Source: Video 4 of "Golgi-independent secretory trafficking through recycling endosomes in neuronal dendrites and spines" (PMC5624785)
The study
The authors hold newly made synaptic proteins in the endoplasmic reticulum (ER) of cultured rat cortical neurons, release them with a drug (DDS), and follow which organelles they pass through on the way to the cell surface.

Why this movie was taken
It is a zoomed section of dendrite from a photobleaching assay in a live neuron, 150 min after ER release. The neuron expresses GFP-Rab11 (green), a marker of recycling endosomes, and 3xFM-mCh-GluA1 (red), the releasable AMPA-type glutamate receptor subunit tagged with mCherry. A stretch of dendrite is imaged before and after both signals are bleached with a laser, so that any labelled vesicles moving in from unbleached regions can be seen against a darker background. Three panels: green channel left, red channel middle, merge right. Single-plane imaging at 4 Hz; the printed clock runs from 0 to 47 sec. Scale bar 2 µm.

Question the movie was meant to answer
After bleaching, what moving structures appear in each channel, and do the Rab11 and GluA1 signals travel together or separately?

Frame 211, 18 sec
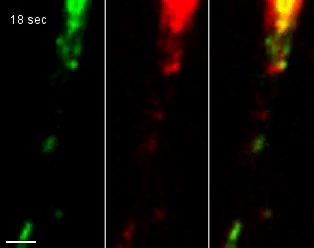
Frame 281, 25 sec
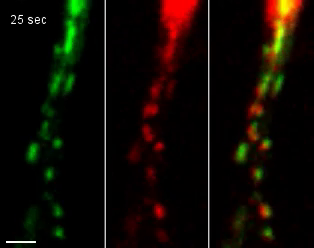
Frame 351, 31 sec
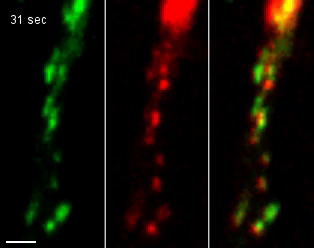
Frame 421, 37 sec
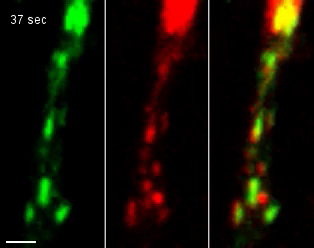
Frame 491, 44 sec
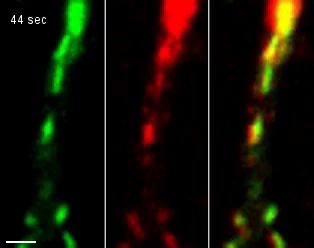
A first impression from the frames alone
Two Rab11 endosomes park in turn at nearly the same spot, beside the mouth of a side branch or protrusion. Seen: a small Rab11 carrier sits still from about 16 to 21 sec, and probably to 23 sec. It is then lost in a crowd. From about 31 sec to the end, a much larger Rab11-rich endosome stops at what looks like the same place, within a few tenths of a micrometre. Pre-bleach frames show a thin labelled process leaving the shaft just beyond this point. The notes treat these as separate pauses and do not link them to the process. Known: branch points and synaptic sites can hold endosomes in neurons. Inference: repeated use by different endosomes favours a fixed local feature, such as a tether, actin patch, microtubule end or already parked bleached organelle, over random motor release. It may be a docking site serving the branch.

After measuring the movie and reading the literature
Two endosomes stop side by side near a branch
In one nerve-cell dendrite, a small recycling endosome sat still for about 14 seconds near the mouth of a thin side process and a larger one then parked about 0.2 µm away, but four of the six carriers seen using the process went past that place without stopping.

The tests that the branch-docking idea needs mostly cannot be run here, and the one that can came out against a general rule. Of six carriers seen entering or leaving the thin side process, two stopped at the site and four did not. There is one site in one dendrite; Video 3 is too coarse and could not be aligned, so repetition is untested.

What is seen is still clear. After bleaching, a small Rab11 endosome slides in at 15.1-15.4 s and stays until at least 29.1 s, within about a pixel. A much larger one comes down the right edge of the shaft, halts at about 30.6 s and stays to the end, 0.18-0.22 µm away.

Two corrections to the first reading follow. The small endosome was not lost at 23 s; after a crowd clears it is 0.04 µm from where it had been. It was therefore present, or had gone for less than 1.5 s, when the second arrived, so an empty berth being reused is not shown. The distance to the neck of the process is 1.3-1.6 µm, not about 1 µm.

Two extra brief stops were found. A carrier leaving the process is held at about 23.5-24.9 s, amid a crowd, and one from the shaft at 41.0-42.2 s before it enters the process; both show in Rab11 and GluA1. Carriers also slow inside the mouth of the process, one for about 0.9 s, so this place is not the only slow point.

Stops are common along this dendrite: six other places held endosomes for 5 s or more, most with no visible branch. Scattering eight stops at random gives a pair this close 15% of the time. A local hold-up remains the best single account, at about 0.4, with chance at 0.3 and the resident endosome acting as the anchor at 0.25. The cause is untested, because no cytoskeletal or synaptic label was imaged.

The source paper plots stationary Rab11 lines in Figure 6D and similar TfR lines in 8F, but the passages read do not analyse them. The nearest published result is lysosomes stalling at shaft actin patches. What is left is one small example with Rab11/GluA1 endosomes near a process. The useful next step is to compare stop rates of branch-bound and passing carriers in many dendrites, with actin and microtubule ends labelled.

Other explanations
1. Chance reuse in a dendrite with many stops. About 0.3. For: 15% in the random-placement model; six other stop places. Against: 2 further brief stops at the site, which the model leaves out; but the one at 23.5 s came in a crowd of carriers.

2. The first endosome is the anchor (collision, tethering or fusion). About 0.25. For: still present at 29.1 s, and the second halts beside it; the two brief stops also happen with an endosome already there. Against: 4 of 6 carriers pass it freely. Its fate after 30 s cannot be resolved.

3. Refilling of a bleached resident. About 0.05. Against: the first spot moves in and is then flat. For: GluA1 at the site rises from about 30 to 70, but as the second endosome arrives.

4. Artefact (drift, padding frames, scale bar, channel offset). Unlikely: neighbours move while the site is still. Red lies about 4 px left and 2 px down of green, so colour separation within a spot is not biology.

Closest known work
Nearest: PMC6669925 (opened at passages): lysosomes and kinesin-driven peroxisomes pause at F-actin patches in the dendritic shaft, often at spine bases; myosin Va tethers long stalls. Same: organelle stalling at local shaft sites. Left as new: Rab11/GluA1 endosomes stopping within 0.2 µm of each other near a process mouth, in one example.

PMC11326776 (opened at passages): GluA1 vesicles confined by shaft actin near stimulated sites; it reports pausing of AMPA-receptor vesicles in Hangen 2018 (not opened). Same cargo; stimulus-driven, no branch.

PMC7067398 (opened at passages): Rab5 early endosomes with microtubule nucleation factors at fly dendrite branch points; the Wnt proteins did not colocalise with Rab11. Same: endosomes at branch points; differs in marker and species.

Esteves da Silva 2015 and Goo 2017, cited in those papers, were not opened.

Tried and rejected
Drift or display artefact: rejected. Refilling as the source of the first spot: rejected by its arrival. Reuse of an empty site: not supported. A site where process-using carriers generally stop: came out against, 2 of 6. A stop unique to the branch: rejected, six other places. Registering Video 4 to Video 3: failed. Not run or not possible: repeat in other dendrites, cytoskeletal labels, re-bleaching, and a pause rate for shaft carriers that do not use the process.

